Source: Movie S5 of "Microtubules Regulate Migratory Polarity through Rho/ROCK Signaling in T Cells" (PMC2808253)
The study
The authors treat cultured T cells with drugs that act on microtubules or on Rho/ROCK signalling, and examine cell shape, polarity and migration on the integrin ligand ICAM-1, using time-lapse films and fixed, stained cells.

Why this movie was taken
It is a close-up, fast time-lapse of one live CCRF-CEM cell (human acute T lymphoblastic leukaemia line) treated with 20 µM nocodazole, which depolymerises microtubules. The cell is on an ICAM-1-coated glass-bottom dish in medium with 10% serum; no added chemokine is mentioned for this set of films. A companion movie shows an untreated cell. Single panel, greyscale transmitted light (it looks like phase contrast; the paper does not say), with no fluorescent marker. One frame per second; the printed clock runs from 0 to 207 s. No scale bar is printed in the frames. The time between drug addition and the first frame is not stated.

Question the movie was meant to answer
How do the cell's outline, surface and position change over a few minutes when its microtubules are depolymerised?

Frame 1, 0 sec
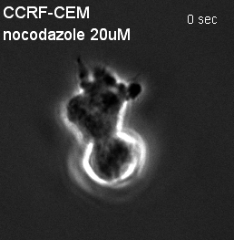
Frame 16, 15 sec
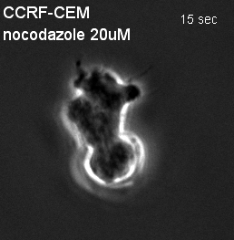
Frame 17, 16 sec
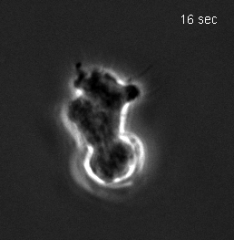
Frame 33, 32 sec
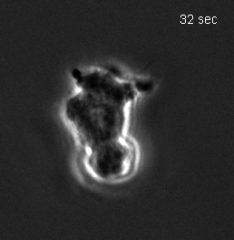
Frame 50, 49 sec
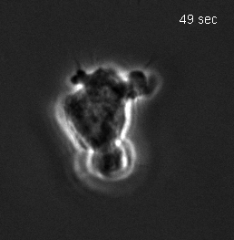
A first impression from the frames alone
The last frames resemble the first with the ends exchanged: the blebbing end has become the rounded lobe and knobs now appear at the opposite side. Seen: at 0 s a haloed, rounded lobe is separated by a waist from a knobby end. That lobe empties and crumples by about 87 s, the knobby end becomes a dome by 129 s, and a second waist forms from about 140 s. At 200-207 s the dome is a haloed sphere, while new knobs appear beyond the waist, beside the crumpled rear. The receiving end now looks like the earlier donor lobe, and pressure release has changed side. Inference: the movie may hold about half of a back-and-forth (or rotating) cycle of cortical contraction, with the cytoplasm about to be squeezed back. Established knowledge: periodic cortical constriction has been described in lymphoblasts and spreading fibroblasts without microtubules (recalled, not checked here), so oscillation itself would not be new. The possible reversal linking lobe emptying, bleb-built dome and switch of bleb side in one T cell on ICAM-1 deserves a check. The film ends before any return flow is seen.

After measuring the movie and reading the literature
Drugged T cell swaps lobes; focus exaggerates it
A leukaemia T cell without microtubules drains one round lobe and builds another about a quarter turn away, but refocusing creates much of the likeness between the last and first frames, no return flow is filmed, and a real exchange of ends was seen in only 1 of 6 cells followed in another film.

What fails comes first. The movie does not show a half cycle: there is one cell, one transfer and no return flow in 207 s. Its ends are not exchanged, and its final frames are altered by refocusing. Cause was not tested.

A T cell that has lost its microtubules is reported to activate RhoA, contract and bleb. In this film the lower lobe drains and is a crumpled remnant by about 87 s, while the blebbing upper-right corner swells into a smooth dome by 129 s. These changes come before any abrupt focus step and are real.

From 152 s the microscope is refocused several times, with frame differences up to 11.4 against a median of 2.3. The same dome has a bright-rim radius of 16.6 px at 181 s, 29.5 at 191 s and 18.6 one second later, and the 181 s frame already looks like the 200 s frames. The small haloed sphere is largely a matter of focal plane. The lobe's direction moved by about 99 degrees, not 180, and the late knobs lie within about 15 degrees of a knob cluster present at 0 s. A knob does grow at 192-198 s between focus steps, so some late blebbing is real.

In Movie S10, also nocodazole-treated but with CXCL12, one of six cells followed goes from a large right lobe to a large left lobe at 495-510 s, then to a large right lobe with a left knob at 570-585 s. Its area fits a single cell. A second cell alternates between ball and lobe. The other four showed no exchange at 45 s viewing, and one kept its knob on one side for most of the film. My automatic lobe measurements failed and the halo offset was weak, so this rests on images. Two of two untreated cells keep one axis, but for only about 80 s.

The paper reports turning, transient protrusions and flow to blebs in this movie; Figure 1D shows the first 60 s of this cell, and Figures 2, 6, 8, 10 and S1 add lost polarity but no swap. Contractions without microtubules are known in lymphoid cells, and directional oscillations in dendritic cells.

Best reading: one transfer of cell contents during ordinary loss of stable polarity, with focus exaggerating the symmetry (about 75%). What is left as new is small: one S10 cell that exchanged ends. Fixed focus, 1 s frames for 15 minutes, a volume dye and a ROCK inhibitor would test it.

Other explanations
(1) Focus artefact explains the whole resemblance. For: rim radius of one dome spans 16.6-29.5 px in 10 s. Against: lobe emptying and dome formation precede the first step at 152 s. Explains most of the halo and final shrinkage; about 15% as the whole account.
(2) Half of a true 180-degree oscillation or travelling constriction in S5. For: one S10 cell and known contractions without microtubules. Against: about 99 deg turn, no return, knobs at an old knob site, 4 of 6 S10 cells without exchange. About 10%.
(3) Random turning of blebbing migration, with no oscillator. Fits the source and the 4 of 6; this is part of the best explanation and cannot be separated from (2) within 207 s.
(4) Rolling or tilting of a loosely attached cell. For: the dome is raised, the stalk persists while the body swings. Not tested (single focal plane), not excluded.
(5) Splice or repeated frames: none found.

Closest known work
Nearest: PMC2808253 (source, opened): same cell; reports flow to blebs and frequent turning, not the swap or second dome.
PMC7265309 (opened in part): nocodazole-treated dendritic cells in channels show 'directional oscillations'. Same: leukocyte without microtubules, reversals. Differs: confined cells, whole-cell travel rather than lobe exchange.
PMC2705188 (opened in part): nocodazole makes suspended DT40 lymphoid cells (89%, n=70) and detached fibroblasts contract; blocked by C3 and Y-27632. Its authors say these are cortical contractions, not blebbing. Differs: not on ICAM-1, no bleb-built dome.
Paluch 2005 and Pletjushkina 2001 are seen only as references in PMC2705188. The lymphoblast oscillation paper was not found and stays a recalled lead. PMC4328143: abstract seen, keyword search empty.
Left as new: only that one CCRF-CEM cell on ICAM-1 (S10) passed its bulk from one end to the other and that S5 has a one-way transfer with a quarter turn.

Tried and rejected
Against my S10 reading: automatic waist and lobe segmentation failed (a check jumped to other cells; a check gave neck ratio about 1 even in visibly waisted frames), so those numbers are not used. Halo offset went from -2.5 px at 495 s to +0.3 at 570 s but returned to -0.6 by 600-615 s while the images still showed the left knob, and it did not mark the early right-heavy frames; weak. Bright-pixel counts in the cycling neighbour varied (188 at 30 s, 399 at 75 s, 209 at 120 s, 301 at 150 s, 108 at 195 s), but 15 s sampling and a drifting cell make any period unsafe. In a check cells B and C lost their track early on. The dark-rim kymograph is confounded by focus after 152 s. Projected area as volume was rejected because it depends on halo and focus.

